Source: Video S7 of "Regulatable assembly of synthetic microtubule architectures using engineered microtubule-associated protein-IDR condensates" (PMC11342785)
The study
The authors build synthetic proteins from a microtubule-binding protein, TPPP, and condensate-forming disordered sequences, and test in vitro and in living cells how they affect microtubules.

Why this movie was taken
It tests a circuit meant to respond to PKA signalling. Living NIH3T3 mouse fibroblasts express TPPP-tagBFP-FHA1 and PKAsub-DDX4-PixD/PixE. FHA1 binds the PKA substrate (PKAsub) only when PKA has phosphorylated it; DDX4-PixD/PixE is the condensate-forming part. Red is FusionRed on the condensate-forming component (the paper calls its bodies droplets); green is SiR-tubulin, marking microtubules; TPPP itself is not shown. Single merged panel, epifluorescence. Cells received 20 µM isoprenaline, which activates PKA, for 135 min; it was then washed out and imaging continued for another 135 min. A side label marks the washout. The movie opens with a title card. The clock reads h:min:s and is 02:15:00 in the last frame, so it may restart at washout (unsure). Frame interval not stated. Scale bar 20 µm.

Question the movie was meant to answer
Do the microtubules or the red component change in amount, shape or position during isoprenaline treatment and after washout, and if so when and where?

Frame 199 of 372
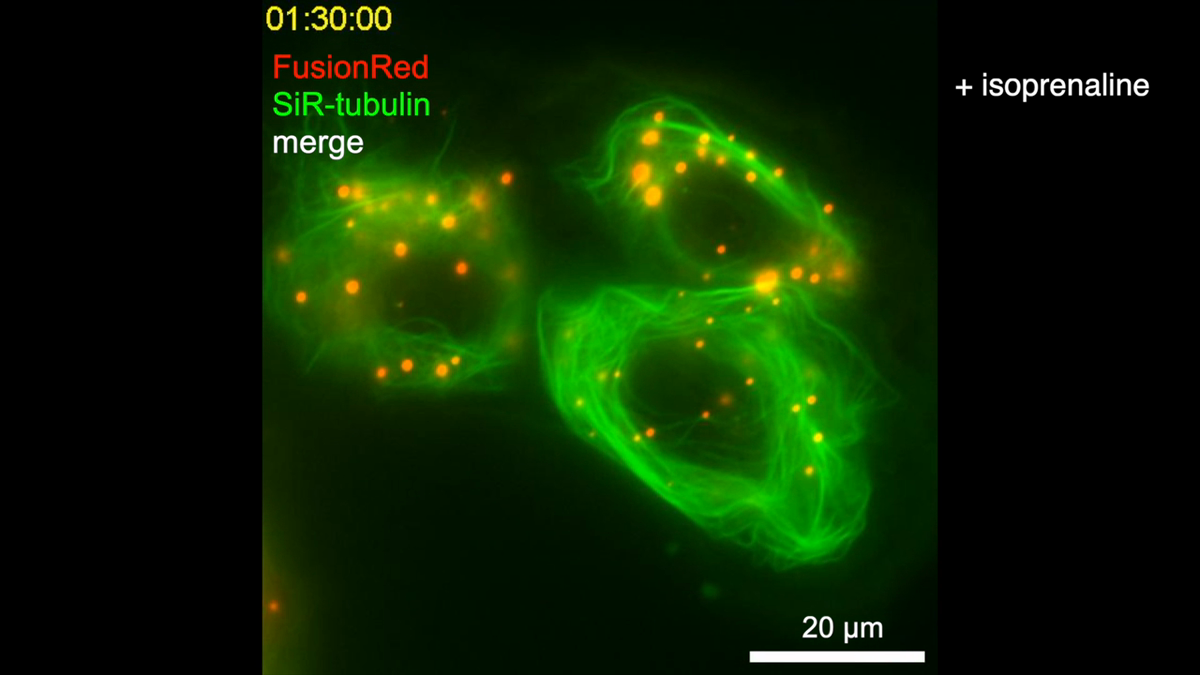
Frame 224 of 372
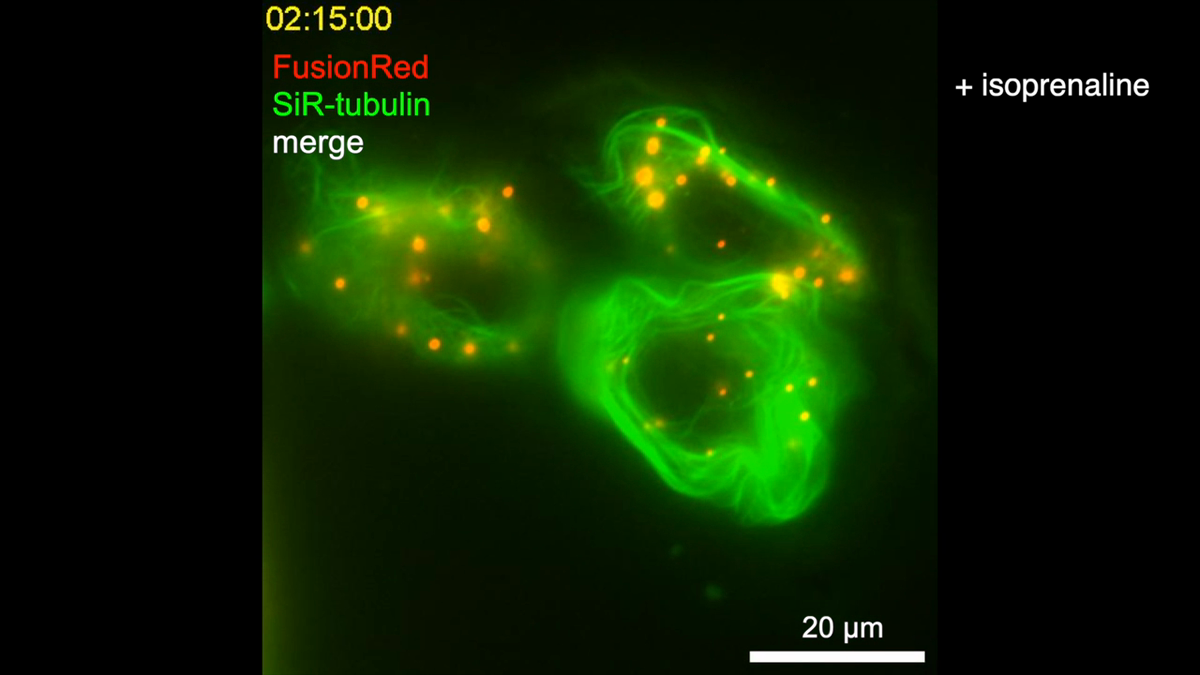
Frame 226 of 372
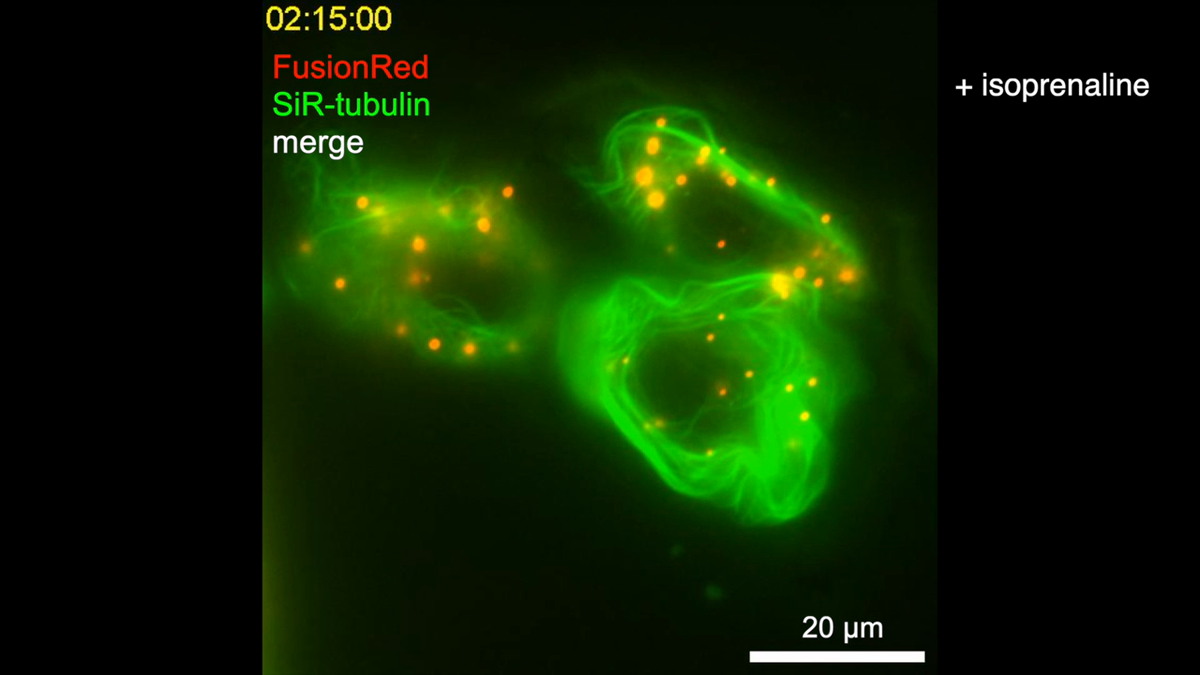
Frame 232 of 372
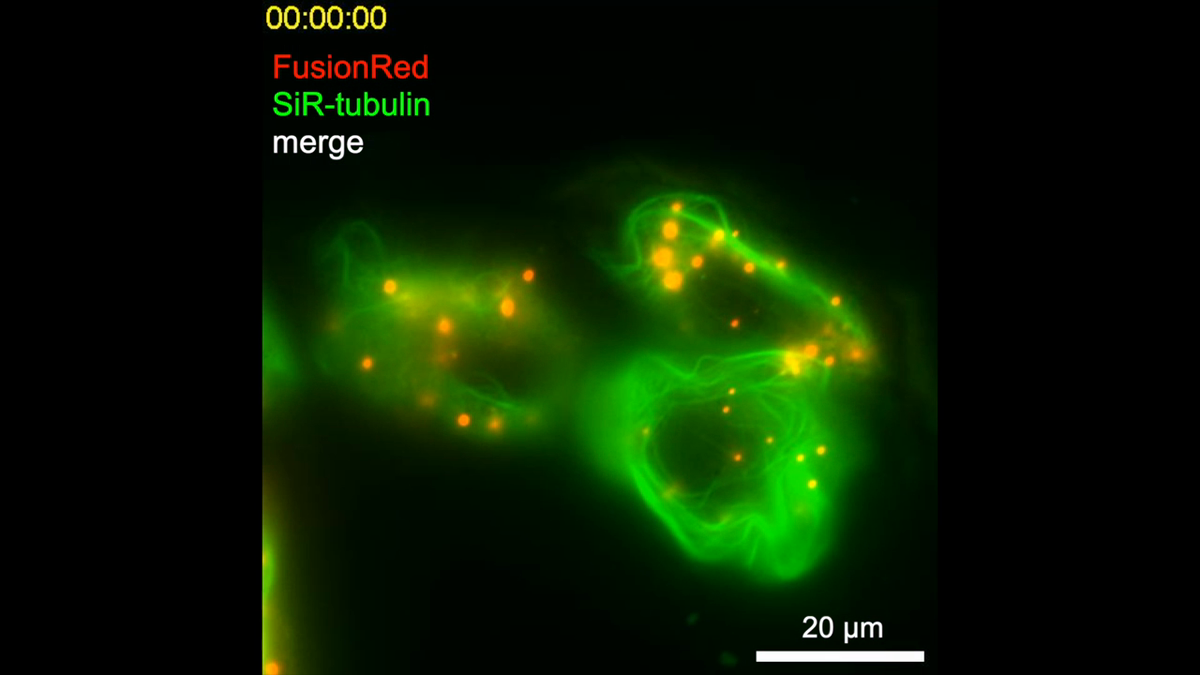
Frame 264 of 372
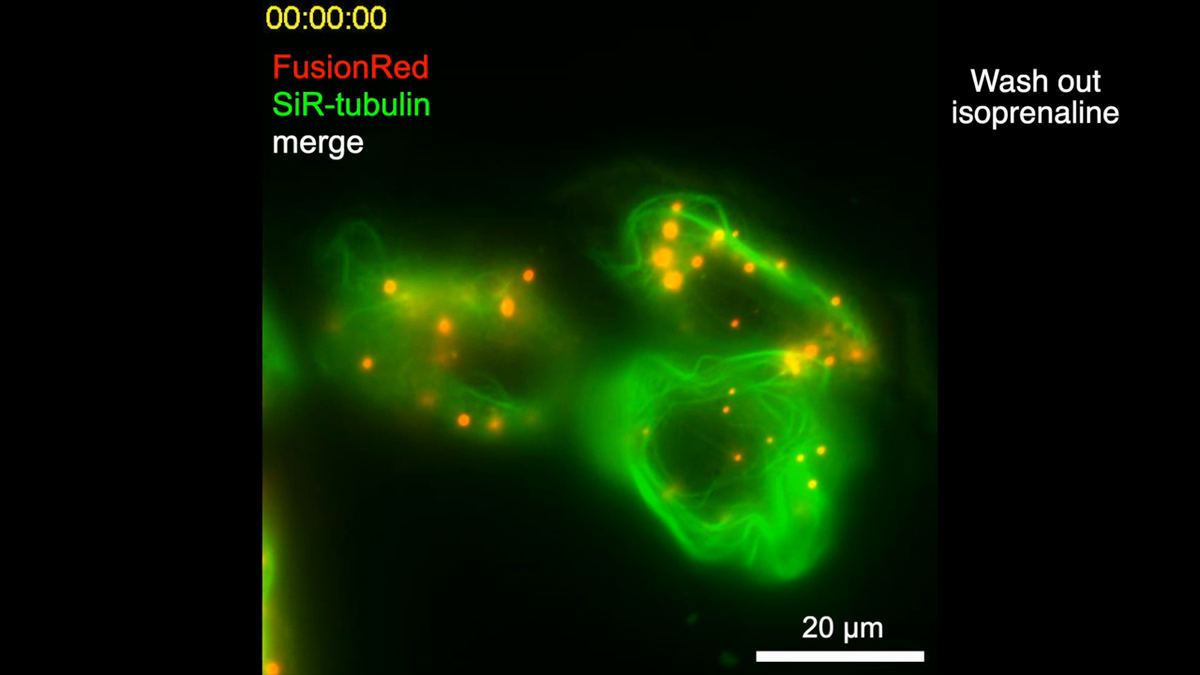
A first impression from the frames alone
SiR-tubulin signal within condensates appears to rise late in isoprenaline and fall again after washout. In the merge, upper-cell droplets are almost pure FusionRed at first. From about 90 min of drug to early washout they carry a visibly larger SiR-tubulin share, strongest in the lobed border body. From about 60 min after washout they look nearly pure FusionRed again. The notes treat the circuit as undetected because FusionRed never coats filaments, but docking could work the other way, with TPPP bringing tubulin or short microtubules onto droplets. That would be a drug-timed, reversible readout. The main alternative is out-of-focus SiR-tubulin haze from rounding cells, which follows much the same time course; SiR-tubulin dimming, FusionRed saturation and a changed display scale could also contribute. Droplets over the upper nucleus, where microtubules are sparse, seem to change less, which fits either reading.

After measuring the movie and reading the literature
Droplets look yellower as their surroundings brighten
Red protein droplets in one cell seem to gain and lose tubulin with the drug, but measured against the microtubule glow around them their own extra green stays constant, so the colour change is most likely overlay.

First, what cannot be tested: there are no raw channels, no control movie and no non-phosphorylatable circuit, and one of my own measurements goes against the verdict. This concerns one upper cell in one movie.

The colour change is real. The upper cell's droplets go from a green/red ratio of 0.69 to 0.80 late in isoprenaline and to 0.55 after washout (by eye).

The reader's refutation test was to subtract the green surrounding each droplet. Core and surrounding green rise and fall together (r = 0.97). After removing the surroundings and a fixed share of red, the remainder is indistinguishable from zero at 20 of 20 time points, while an injected rise is recovered at 20 of 20. Without the red correction, the green above the surroundings is 42-48 grey levels at 19 of 20 points. Within the same time point, droplets on dim and on bright surroundings carry a similar excess, as a simple additive overlay predicts. A change smaller than about 5-8 levels would be missed.

Against this, converting the video to linear light makes the upper-cell excess nearly double and return (124, 229, 139). If the authors' merge were gamma-encoded, that would favour recruitment. Microscopy merges normally put camera counts directly into grey levels (established practice, not checked here), and the similar offset on dim and bright surroundings agrees. I therefore keep overlay, at about 88%.

The border body is one object lying on converging fibres. Its unmixed green exceeds the ring median at 10 of 10 points, by +3 to +22, but within the spread of its surroundings (SD 26-31) and without a steady increase: +16 at 45 min and +14 at 135 min. A local gain there is not excluded.

The source of the constant green offset is unresolved. Display colour supplies some: a red-only panel in S4 has green/red of about 0.19. Bleed-through or a constant tubulin content could supply the rest.

The paper reports the changing surroundings. Fig. 5H plots bundling that rises over two hours of isoprenaline and falls after washout, with a nearly flat control (n = 3 cells each). Why the surroundings brighten in this cell is not separated: bundles tighten, cells retract and focus worsens. Fig. S7 shows the same cells and the control; I see no droplet spots in its small SiR panels. Tubulin on DDX4 hubs is reported for rapamycin with nocodazole, and the S6 SiR panel shows such signal is measurable.

Verdict: a true hue change, most likely an overlay artefact; droplet recruitment of tubulin is not supported.

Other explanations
1. Reversible drug-timed tubulin recruitment to droplets generally (about 6%). For: hue timing, linear-light excess, circuit logic. Against: flat display-value excess at 20 of 20 points, similar offset on dim and bright surroundings. 
2. Local gain only in the border body (about 6%). For: lobed shape, yellowest body, excess +11 -> +22 between 60 and 90 min. Against: already +16 at 45 min, back to +14 at 135 min, within ring SD, fibres overlap it. 
3. Display rescaling or SiR dimming as contributors, not the whole cause. For: background steps, late dimming; the control stills in Fig. S7h also look altered across washout. Against: ring green rises steadily before the washout splice. 
4. Red clipping alone: unlikely, since median red core stays about 236-253 from 15 min on while green varies. 
5. Constant tubulin in droplets: not excluded, not drug-timed.

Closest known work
PMC11342785 (opened, the source): tubulin colocalises with TPPP-loaded DDX4 hubs under rapamycin plus nocodazole; bundling rises and falls with isoprenaline. Left as new would be a reversible PKA-timed tubulin load in droplets, which is not supported here. PMC9239687 (opened): CAMSAP2 condensates recruit tubulin in vitro; different protein, not signal-timed. PMC6959270 and PMC10284871 (not opened; abstract openings only): TPX2-tubulin co-condensates.

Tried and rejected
Linear-light conversion: for all cells pooled, ratio 0.17-0.29 with peaks at 15 and 60 min after washout; for the upper cell alone with tight rings it rises and falls with the drug. Not adopted, because it assumes gamma-encoded intensities and dim- and bright-surround droplets have a similar display offset; it is the main evidence against me. Outer rings (8-13 px): core prediction explained only 55% of variance because they straddle fibres, and upper-cell ratios were 0.24-0.26 before and during the drug but 0.26-0.27 late in washout, opposite to the claim. Low-variance rings: 0.25 at start, 0.23-0.24 late in drug, 0.25-0.27 in washout. S8 gave only 5-15 droplets, of higher ratio, 0.28-0.45. Bleed-through could not be settled: no filter details were found. No test was possible of raw channels, a vehicle control or non-phosphorylatable PKAsub.

